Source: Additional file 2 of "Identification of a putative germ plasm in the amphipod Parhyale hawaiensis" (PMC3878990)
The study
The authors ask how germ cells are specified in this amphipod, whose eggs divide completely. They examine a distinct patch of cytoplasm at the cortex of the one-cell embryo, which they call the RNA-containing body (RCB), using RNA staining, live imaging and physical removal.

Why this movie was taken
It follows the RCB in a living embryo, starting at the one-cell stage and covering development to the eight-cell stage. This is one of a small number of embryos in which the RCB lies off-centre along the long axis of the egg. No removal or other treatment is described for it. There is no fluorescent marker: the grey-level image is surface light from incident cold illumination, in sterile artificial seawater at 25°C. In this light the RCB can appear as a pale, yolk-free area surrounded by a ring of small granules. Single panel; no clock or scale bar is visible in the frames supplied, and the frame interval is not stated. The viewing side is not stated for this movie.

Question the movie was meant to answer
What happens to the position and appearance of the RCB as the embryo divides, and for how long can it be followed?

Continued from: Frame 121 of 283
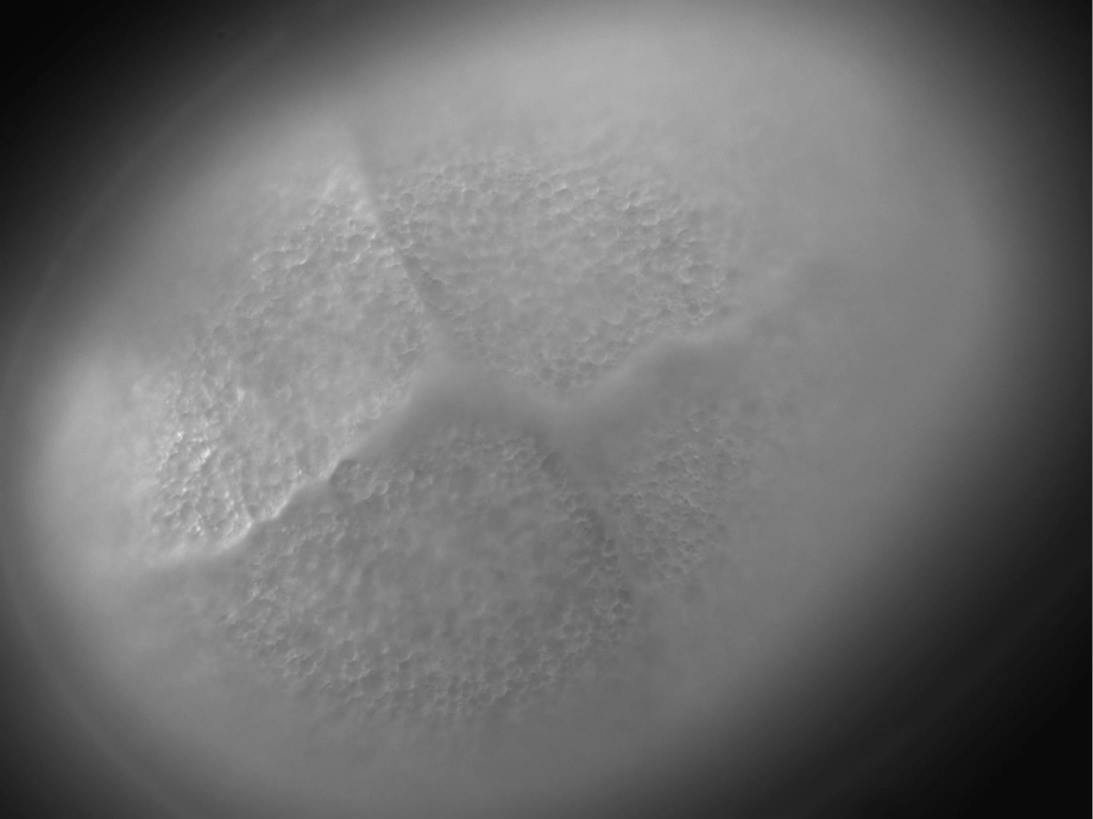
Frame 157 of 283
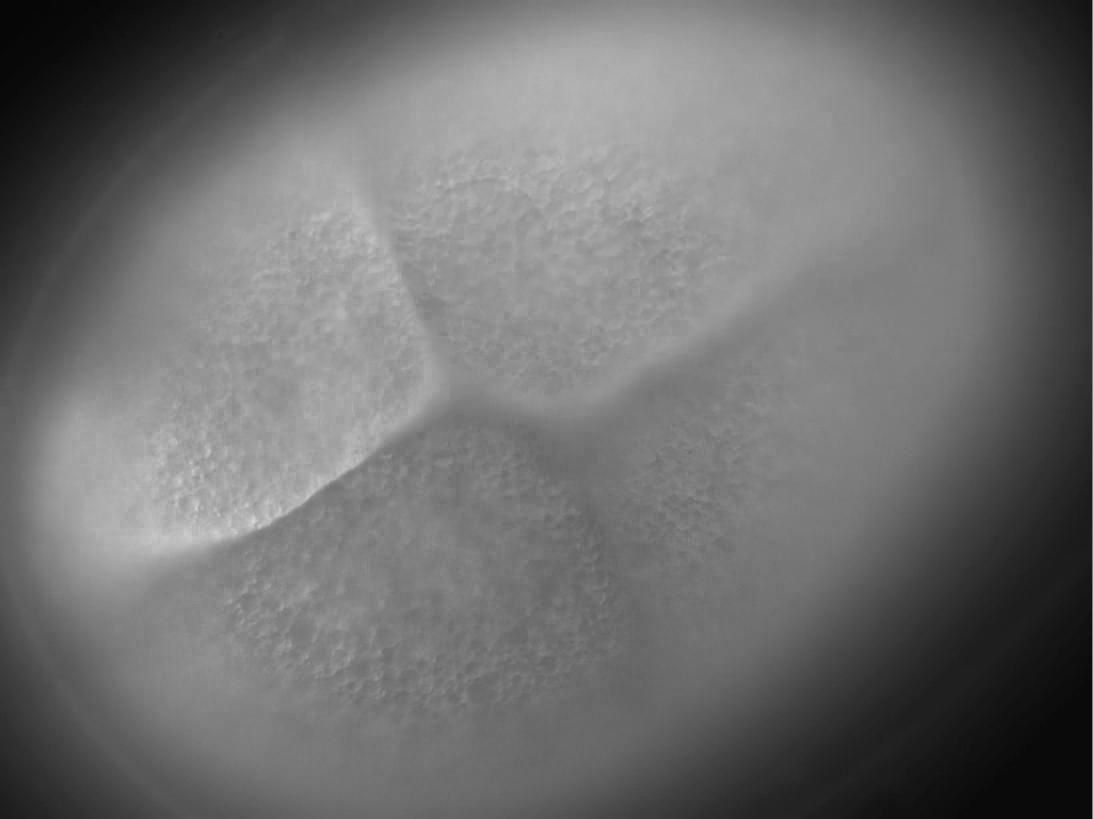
The embryo stays at four cells, and the second-cleavage boundaries mature much as the first did. Along the boundary running toward each end of the egg, the scalloped lips left by furrowing flatten progressively; most of the raggedness is gone by mid-interval and smooth, nearly straight or gently curved edges remain. Relaxing contractile cortex, with tension drawing the facing surfaces taut, would produce this.

The same two diagonal cells keep facing each other across the centre, but their shared groove narrows as the cells settle together. This arrangement is therefore stable for now. Late on, the cells' shoulders soften beside several boundaries, including the sharp stretch of the old valley. That may be early rounding before third cleavage, but it is slight, and no new furrow crosses any visible cortex.

The RCB does not reappear as a distinct pale patch. The smooth, pale strip at the centre follows the sloping cell edges, so it is not good evidence of RCB material. Dispersal, burial and inheritance by one daughter all remain possible.

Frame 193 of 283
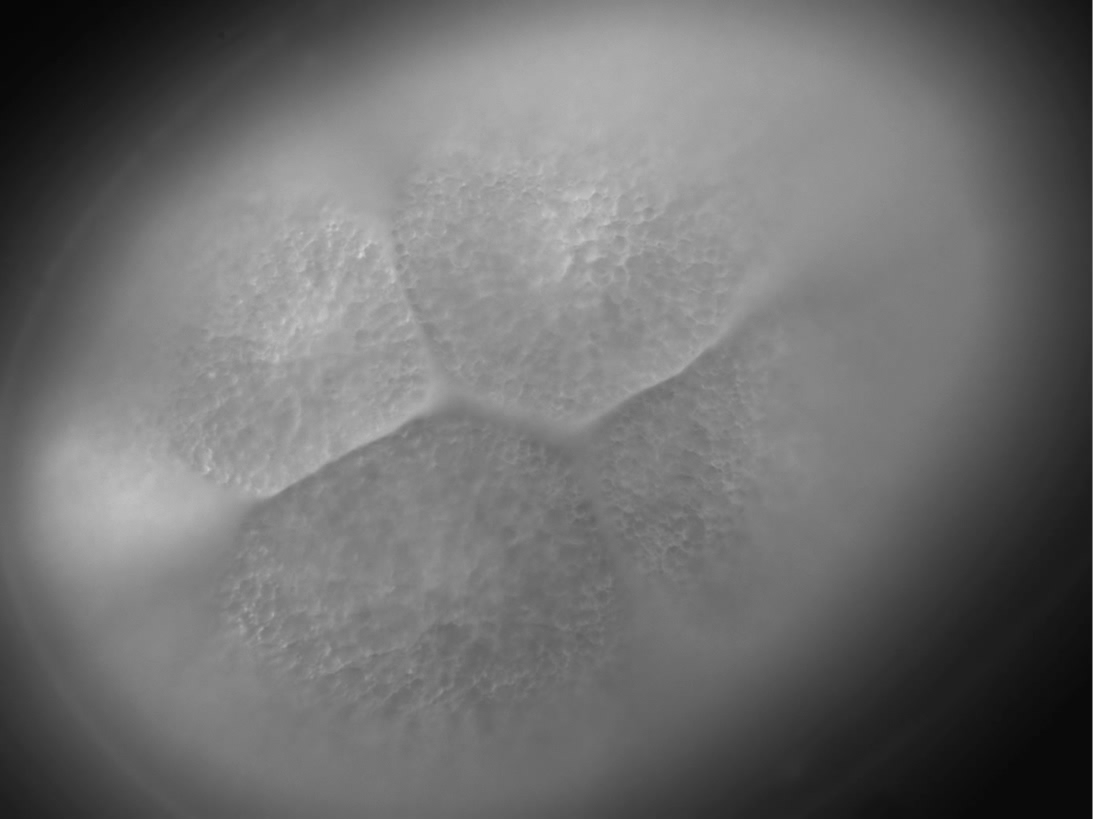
The embryo, still at four cells, begins third cleavage. Late in the interval a pale focus develops near the middle of two neighbouring cells on opposite sides of the first cleavage boundary. Large granules come to point toward each focus like spokes, and a third cell shows the same radial order faintly. Centred, radial patterns in several cells at once are what mitotic asters, or yolk-poor cytoplasm around the nucleus, would make on reaching the cortex. A contracting cortex could also crowd and line up granules, and the asters themselves are not seen. No furrow crosses any cell's in-focus cortex.

In the last few frames, one of these cells quickly pulls its outer corner inward, opening a broad slope at that end of the egg. This comes about 85 frames after second cleavage began, matching the gap between first and second cleavage, so it is probably division starting rather than chance reshaping. At the opposite end, the second-cleavage valley closes to a sharp line.

The pale foci are poor candidates for the RCB: they appear together in descendants of both first-cleavage cells, whereas the visible site entered only one. The RCB itself remains untraceable.

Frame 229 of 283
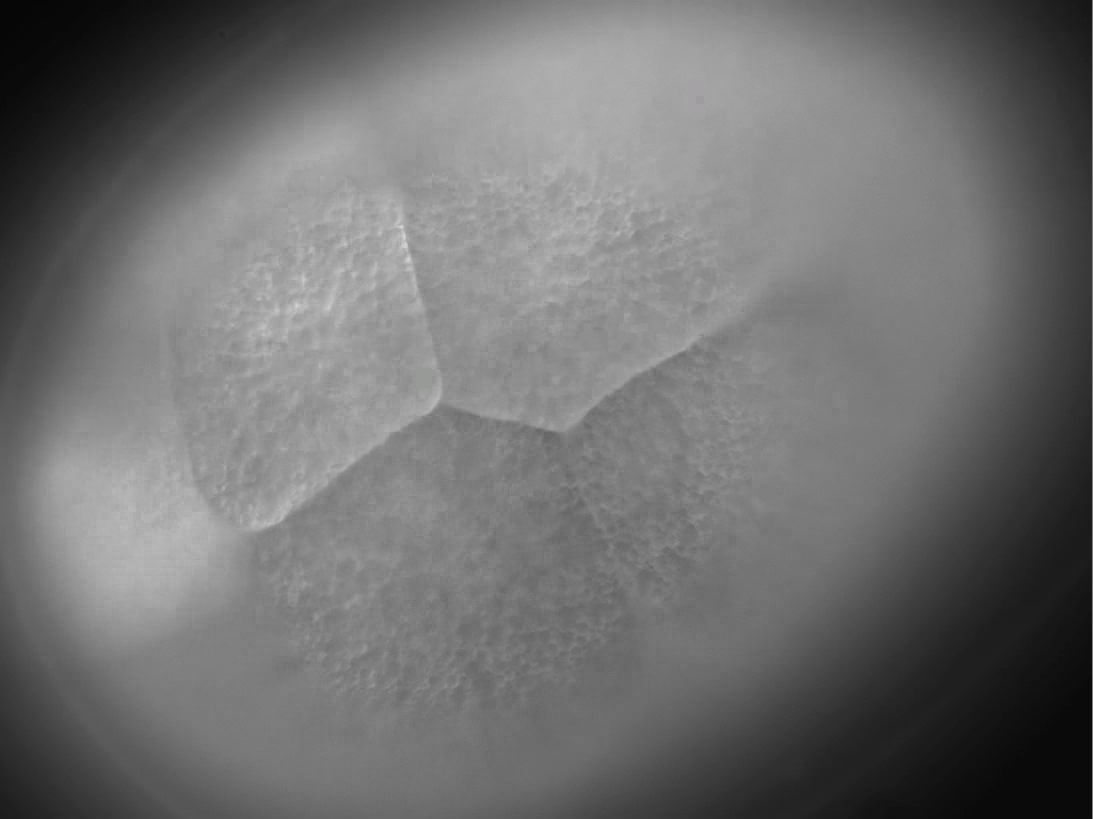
The embryo is probably completing third cleavage, most clearly in the cell whose outer corner pulled inward. Within the first few frames that cell gains a smooth, curved outer edge, which persists and later straightens and lengthens toward the egg margin. Beyond it lies a pale, rounded, lower-lying region, probably its outer daughter, though a neighbour's daughter could contribute. The other cells' outer limits lie out of focus, so eight cells cannot be counted. A companion control embryo at eight cells, viewed from the vegetal side, has the same layout: central micromeres with curved outer edges and larger macromeres beyond. The central cells here are therefore probably the micromeres.

The pale foci stay within the central cells. One is crossed by short, radial folds at first, then both gradually dim and the spoke-like order weakens in the third cell, as expected if asters shrink or withdraw after division.

The central groove tightens early from a soft valley to a thin line, and the boundary between the two cells with foci sharpens too. Relaxing cortex and growing adhesion probably press the cells together, as after second cleavage. The same diagonal pair stays in contact. No RCB patch reappears, so its inheritance remains unresolved.

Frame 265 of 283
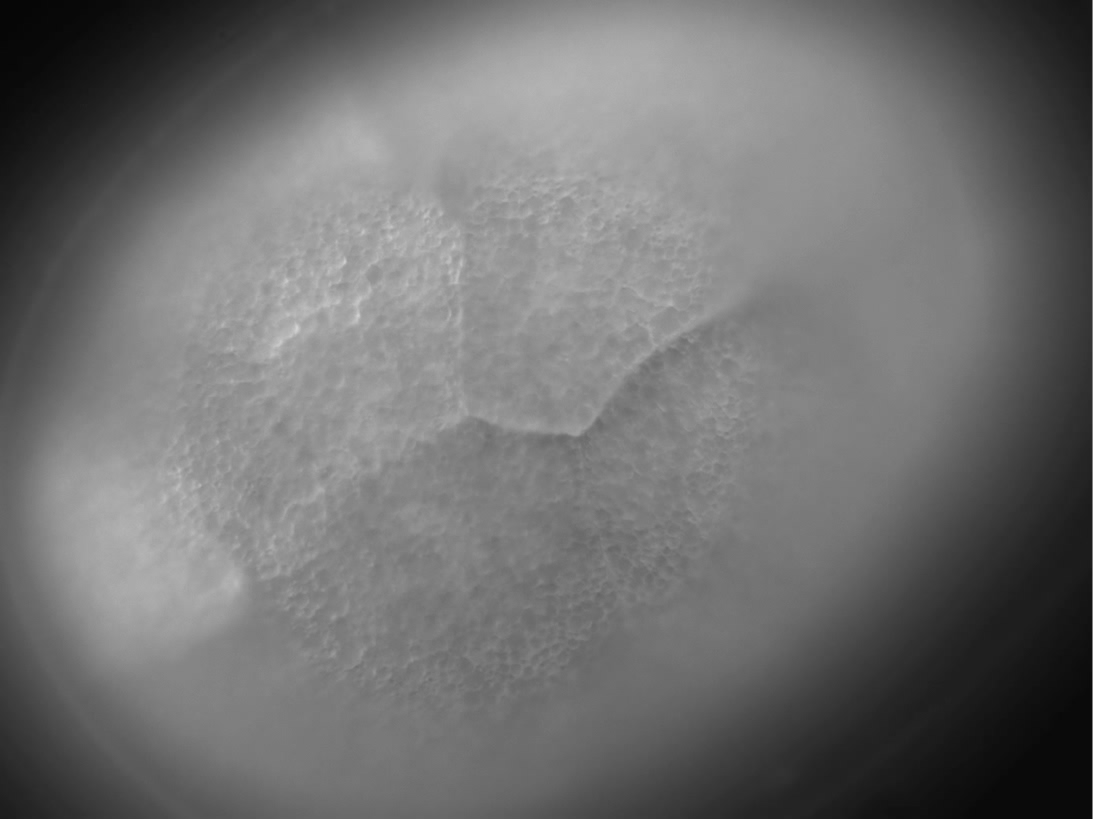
The embryo is settling after third cleavage, with its central cells, probably the micromeres, flattening and pressing together. The cell that pulled its outer corner inward changes most. Its smooth outer edge fades early, and granular cortex then seems to run across the former line. Its raised border along the second cleavage also sinks until the two cells lie almost flush. Falling cortical tension and growing adhesion would do this, and the cells also flattened together between the first two cleavages. The cells probably have not fused, since a faint line remains along that border and a faint rim remains near the lost edge. Fading here more likely means that neighbours lie level than that a boundary has gone.

The pale, rounded body beyond the edge persists and gains a clearer, bulging tip at the junction. A second pale body becomes better defined beyond the outer end of the boundary between the two central cells that had pale foci, where a small notch opens late. Both are probably outer daughters, but eight cells still cannot be counted.

The central diagonal contact persists. No distinct RCB patch reappears.

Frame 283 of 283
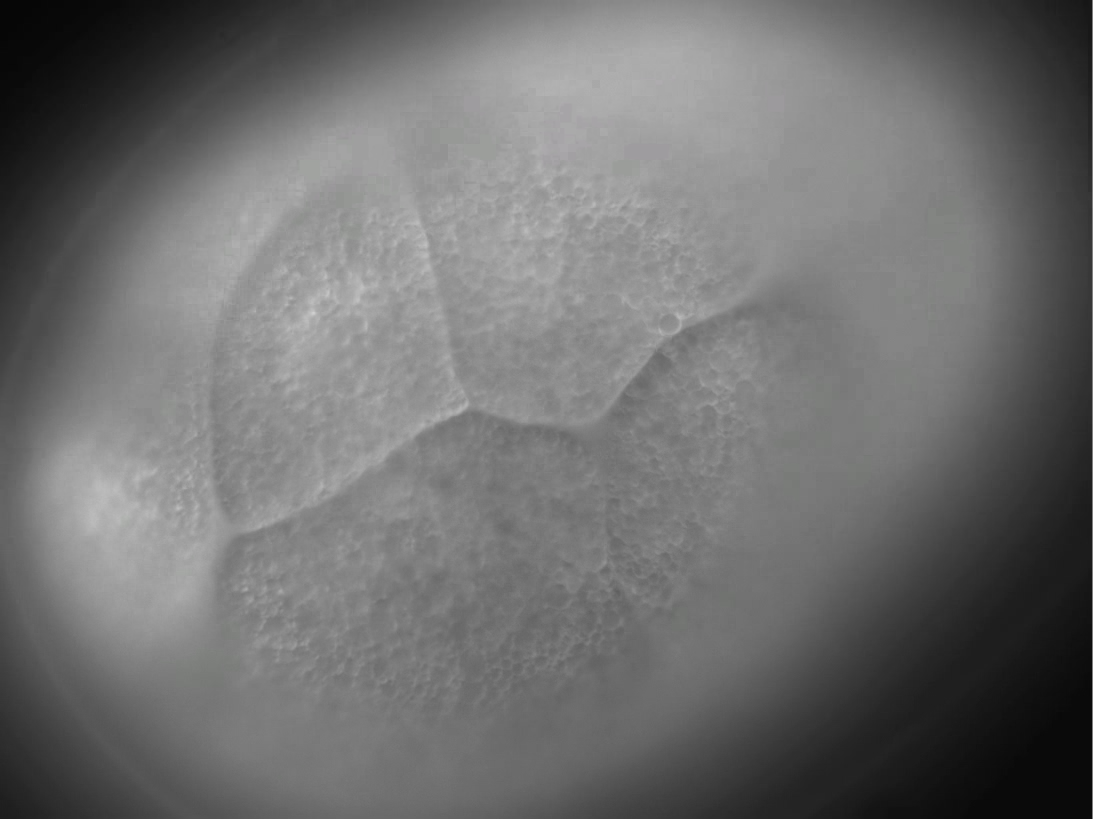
The central cells become sharply bounded again, which fits an embryo at the eight-cell stage rounding up before another division. In the cell that had flattened most, a curved outer edge returns faintly first, where the earlier one lay, then the borders with its two central neighbours sharpen and straighten into smooth lines. It is probably the boundary with an outer daughter, hidden while the cells lay flush. Briefly, a faint curved rim also outlines the neighbouring cell across the first cleavage boundary, then blurs; it may be that cell's own boundary with an outer daughter. Rising cortical tension would do this. It comes at about the stage when the two-cell embryo rounded before second cleavage, and micromeres in a companion control embryo sharpen in the same way before fourth cleavage.

The pale body beyond the returning edge loses its bulging tip and now meets two central cells at a tight junction. The second pale body fades as its notch smooths out, and the remaining stretch of the first cleavage boundary stays faint. Not all outer cells can be counted.

No RCB patch reappears. In this embryo it was traceable into one cell at first cleavage, but lost during second cleavage; surface light cannot show which later cell, if any, inherited its RNA.

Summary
The undivided Parhyale egg keeps yolk out of one cortical patch, the RCB, which lies off-centre in this embryo (frame 1). No frame interval is given, so times are frame numbers. The surrounding cortex first spreads (frames 1–9), then draws together (frames 13–20), and fine granules shut the patch at frames 12–15. The flank nearest it then flattens (frames 21–23), starting first cleavage. The main furrow (by frame 42) skirts this site, a passing side cleft cuts into it, and it is left visibly in one of the two cells, near the new boundary. There it persists as a finely granular, sometimes pale area while the cells flatten together, then round up (frames 101–104). Both cells then divide nearly together, giving four visible cells by frame 121, and the RCB site is lost. One diagonal pair keeps contact across the centre. Near frame 193, pale foci with radially arranged granules mark several cells, and one pulls in a corner; its curved outer edge forms by about frame 198, fades after frame 234 and returns by frame 283. This is probably third cleavage, with central micromeres in view. Cleavages begin about 85 frames apart (near frames 24, 109 and 193). Contractile furrows and changing cortical tension probably drive these shape changes; neither is seen directly.

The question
The movie answers partly. The RCB's position is clear through first cleavage: the site stays off-centre, shifting only slightly with the surrounding cortex (frames 1–23), enters one cell beside the furrow (frame 42) and stays there until second cleavage begins beside it (about frame 109). Its appearance changes from an open, yolk-free patch to a finely granular area before the egg divides. The open patch can therefore be followed only at the one-cell stage, and its probable remnant through two cells. It cannot be traced once second cleavage is complete (frames 121–283). Surface light cannot show whether the material dispersed, sank, was shared or entered one daughter, and not all eight cells can be counted.

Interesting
First, the RCB's open face closes within about three frames (12–15), shortly before first cleavage. A companion untreated embryo does the same. The closure is clear; its cause is not. The RCB may sink or contract, or release whatever excludes yolk, perhaps on a cell-cycle signal; a general cortical contraction accompanies it but is too small to explain it alone. Imaging labelled RNA in depth, with cell-cycle or actin inhibitors, would separate these.

Second, first cleavage leaves the visible site in one cell, whereas in the companion embryo the furrow runs through the site. That is fairly certain at the surface, but unequal RNA inheritance is a guess, because material may enter the furrow or the side cleft. Off-centre placement may bias which cell receives the RCB, or the RCB and furrow may share positional cues. Staining RNA in centred and off-centre embryos at two and four cells, then tracing germ cells, would test this.

Third, the cells alternate between flattening together and rounding apart, rounding just before second cleavage (frames 101–108) and again near the end (frames 268–283), about when a fourth cleavage would be due. Periodic cortical tension could coordinate division and adhesion. I am fairly confident of the shape cycle, but not of its cause; an even dimming at frame 104 is only a lighting change. Myosin and nuclear markers, tension measurements and myosin inhibition would test it.

